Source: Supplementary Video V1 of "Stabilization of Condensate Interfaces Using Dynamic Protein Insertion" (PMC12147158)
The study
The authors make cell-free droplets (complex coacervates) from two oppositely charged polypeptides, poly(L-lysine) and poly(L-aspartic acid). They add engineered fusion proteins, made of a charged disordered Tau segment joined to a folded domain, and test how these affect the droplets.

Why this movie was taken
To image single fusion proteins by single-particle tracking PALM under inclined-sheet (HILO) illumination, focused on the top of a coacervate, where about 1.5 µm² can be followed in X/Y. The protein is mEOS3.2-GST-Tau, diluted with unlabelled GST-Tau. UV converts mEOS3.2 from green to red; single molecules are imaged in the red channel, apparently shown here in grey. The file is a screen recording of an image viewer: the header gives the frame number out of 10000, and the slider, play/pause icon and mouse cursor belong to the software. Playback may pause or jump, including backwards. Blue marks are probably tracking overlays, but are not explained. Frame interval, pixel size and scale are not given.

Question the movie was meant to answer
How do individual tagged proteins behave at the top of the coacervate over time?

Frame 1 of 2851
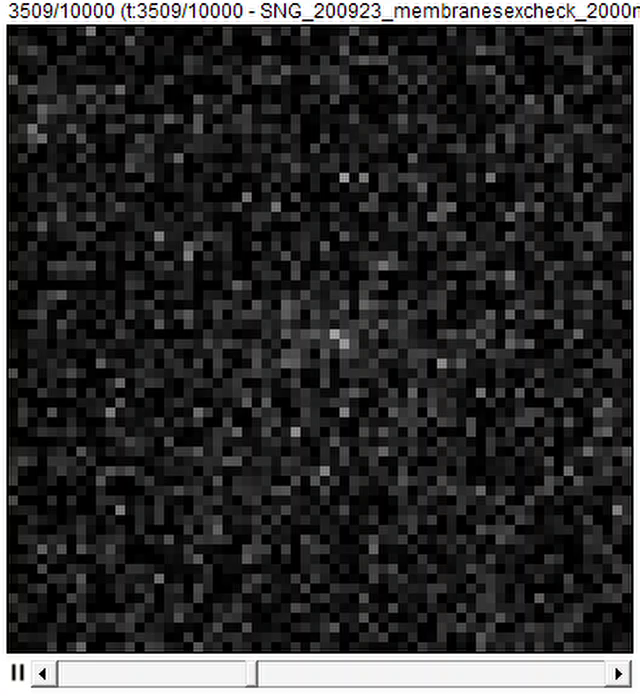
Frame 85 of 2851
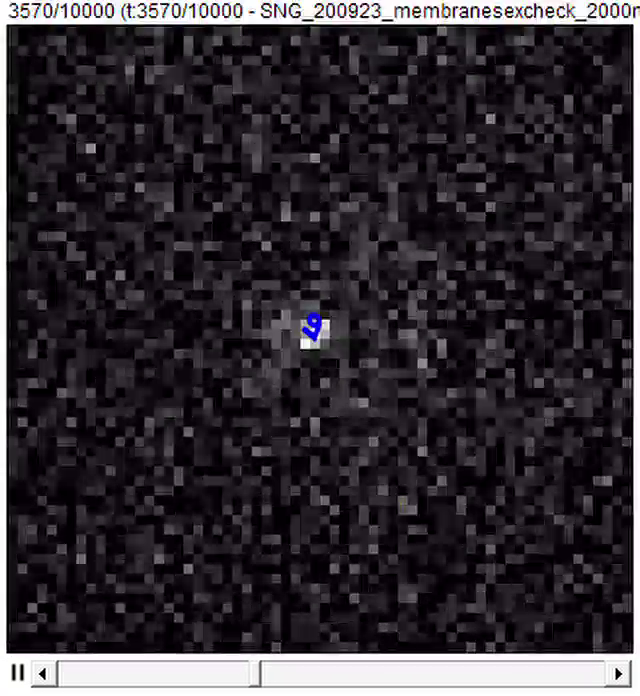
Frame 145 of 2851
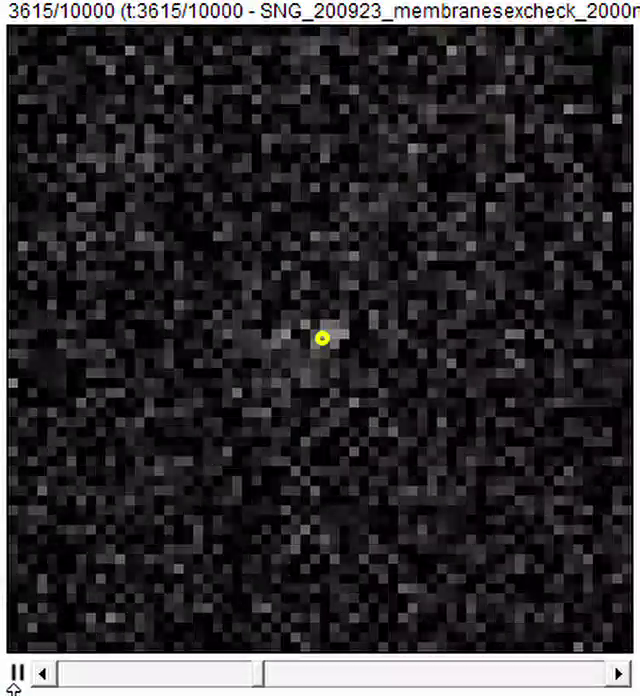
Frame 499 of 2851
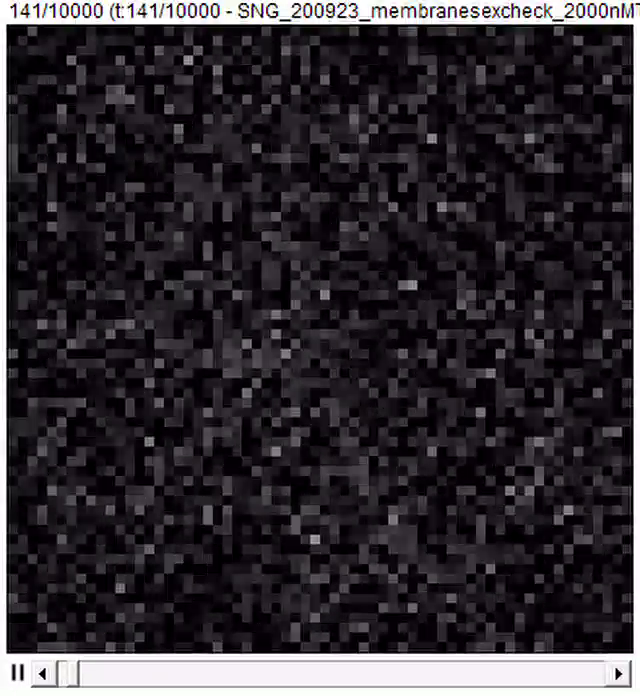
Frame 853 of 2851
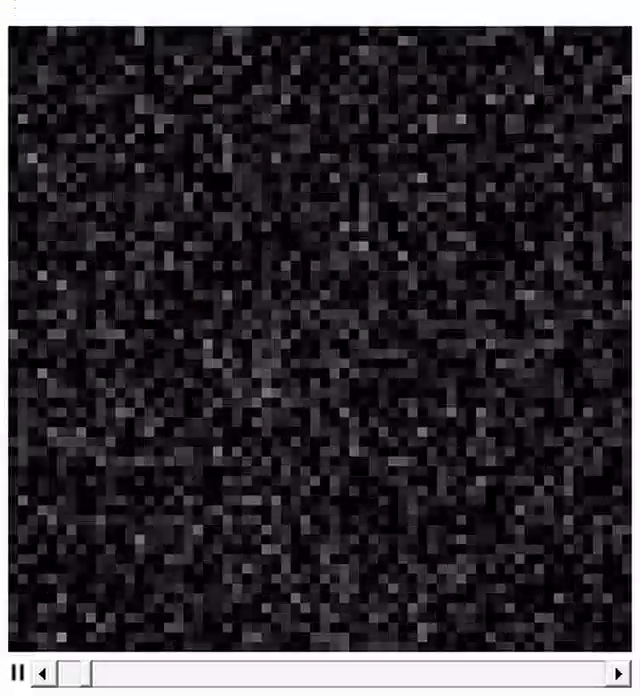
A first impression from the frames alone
MEOS3.2-GST-Tau may occupy a shell: displayed detections look ring-like in 1–1780 but central in 3509–3674. Seen: in the displayed frames from the 1–1780 stretch, nearly every compact or marked molecule (movie frames 967, 1015, 1451, 1531, 1612, 1934, 2015, 2035, 2143, 2161, 2173, 2815) lies around an emptier middle, roughly one and a half to three spot widths from its centre. In the 3509–3674 stretch, most marked molecules (frames 85, 145) lie in or near that middle. Inference: if GST-Tau coats the droplet, a focal plane slightly below the apex would cut the coat as a ring, and a plane at the apex would show a central patch. Focus drift or slight droplet settling between the stretches would then give evidence for a surface layer that neither stretch gives alone. Against it: this is a small, selected set of frames. The fuller analysis in the summary found no significant lack of detections in the middle of 1–1780 and only a slightly brighter rim. Lateral drift, changed UV conversion or a few central blinkers could also explain the shift.

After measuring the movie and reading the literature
Ring of coat protein, plus one bright spot
In one filmed droplet the tagged protein outlines a ring about 2 micrometres across, consistent with the surface coat the paper already shows, and the apparent move to the centre in later camera frames comes mostly from one persistently lit spot, although a small change of focus cannot be ruled out.

Two tests this finding needs cannot be run: there is no focus record, and there is no second movie. Everything below is one droplet.

The paper proposes that GST-Tau forms a mobile monolayer on the coacervate. The first reader saw molecules around an emptier middle in camera frames 1-1780 but centrally in 3509-3674, and suggested that focus drift had moved the section through a shell.

The ring is real in intensity. Averaging 501 frames gives an uneven ring of radius 6.4 pixels, about 1.0 um. The rim exceeds the middle in 8 of 8 sectors and in 10 of 10 separate 47-frame windows; off-droplet centres give almost nothing. Counts of detections are weaker: 10 of 55 and 16 of 81 events in the inner half do not differ from a filled disc, and shell-versus-disc fits depend on the assumed edge. The left arc dominates.

The central look of the other stretch is mostly one site, 2.5 pixels from the ring centre. It supplies 36 of 44 tracking marks and is lit in 47 of 47 frames, against 8.8% of frames in the first stretch. None of the 5-7 other events lies within 4 pixels of the centre.

Whether the ring is unchanged beneath that site is less certain. With the site masked, the dip is not significant and is shallower than in most windows of the first stretch; the bottom sector has no rim; and the best registration is about a pixel, slightly beyond the normal scatter. Much of this is the site's own halo: when the same site lights up in the first stretch (44 frames), the middle fills to the same level, though wider masks leave one to two grey levels unexplained. Rim excess and spot width, measured without the site, do not differ. A focus change is therefore not needed for the main effect, but a small one is not excluded.

That the ring is a section of the coat is inferred. The paper shows that coat independently, by cryo-TEM in Fig. 3 and as rings in Fig. 4B,C. Fig. 4F is probably the reconstruction of this recording, since three of three bright sites match by eye, and already shows a rim-rich patch. Similar GST-fusion films are published.

The site's nature is untested. Reactivating mEOS3.2, which blinks over seconds, a small aggregate, a docking site and a contaminant look alike here. The result is an ordinary view of a published shell, with a time contrast caused mostly by one spot.

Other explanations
1) Small focus drift or settling between stretches (first reader). For: A's masked dip is shallower than in most B windows and 1-2 grey levels of middle signal are left after matching for halo; no focus record exists. Against: equal spot width and rim-outside excess, and 0 of 5-7 other events within 4 px of the centre, though these are few and neither measure is a sensitive focus gauge. As main cause 0.08; as minor contributor not excluded. 2) Lateral drift. For: offset about 1.1 px v at most 0.7 px in B windows. Against: too small to bring a ring of radius 6.4 px to the centre. 0.03 as main cause. 3) Filled disc or sphere with patchy emitters. For: p=0.28-0.31 on inner counts; 8.5 px disc not rejected. Against: intensity dip in 8/8 sectors and 10/10 windows. 0.08 as cause of the ring. 4) Identity of the site: one reactivating mEOS3.2 (PMC7536177 reports blinking cycles of seconds), several molecules at an aggregate or docking site, or a contaminant. Signal in every sampled frame with many track colours favours several emitters or a contaminant, but this recording cannot separate them. 5) Refractive-index lensing, which the SI says interfered, may strengthen the left arc. 0.04 as cause of the ring.

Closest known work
Nearest: PMC12147158 (source, opened): same protein and surface layer, published rings, probably the same reconstruction. Left over: only the A/B contrast and its single-site explanation, in one droplet. PMC12424167 (opened): GST-GFP-RGG and MBP-GFP-RGG films around RGG-RGG condensates; same design and core-shell look, different condensate, no single-molecule imaging in the passages read. PMC7536177 (opened): mEOS3.2 blinking over seconds gives false clusters; same fluorophore, on lipid bilayers. PMC12232295 and PMC10526803 (titles and openings only): alpha-synuclein at coacervate interfaces; mRNA at condensate boundaries in cells.

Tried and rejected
Inner-half counts v a disc: not significant in B although intensity shows the ring. KS model comparison: depends on chosen radius, not used as proof. Ring v Gaussian residuals: confounded by the left arc. Ring fit to A alone: did not converge. Masked rim-minus-middle in A: not significant, and at the low edge of B windows; wider masks and a B control with the same site lit account for most but not all of it. My first spot-width comparison (0.91 v 0.94 px) mixed the hot site into A; redone without it, 0.97 v 0.96. My earlier wording 'no sign of a focus or position shift' was too strong and is withdrawn.

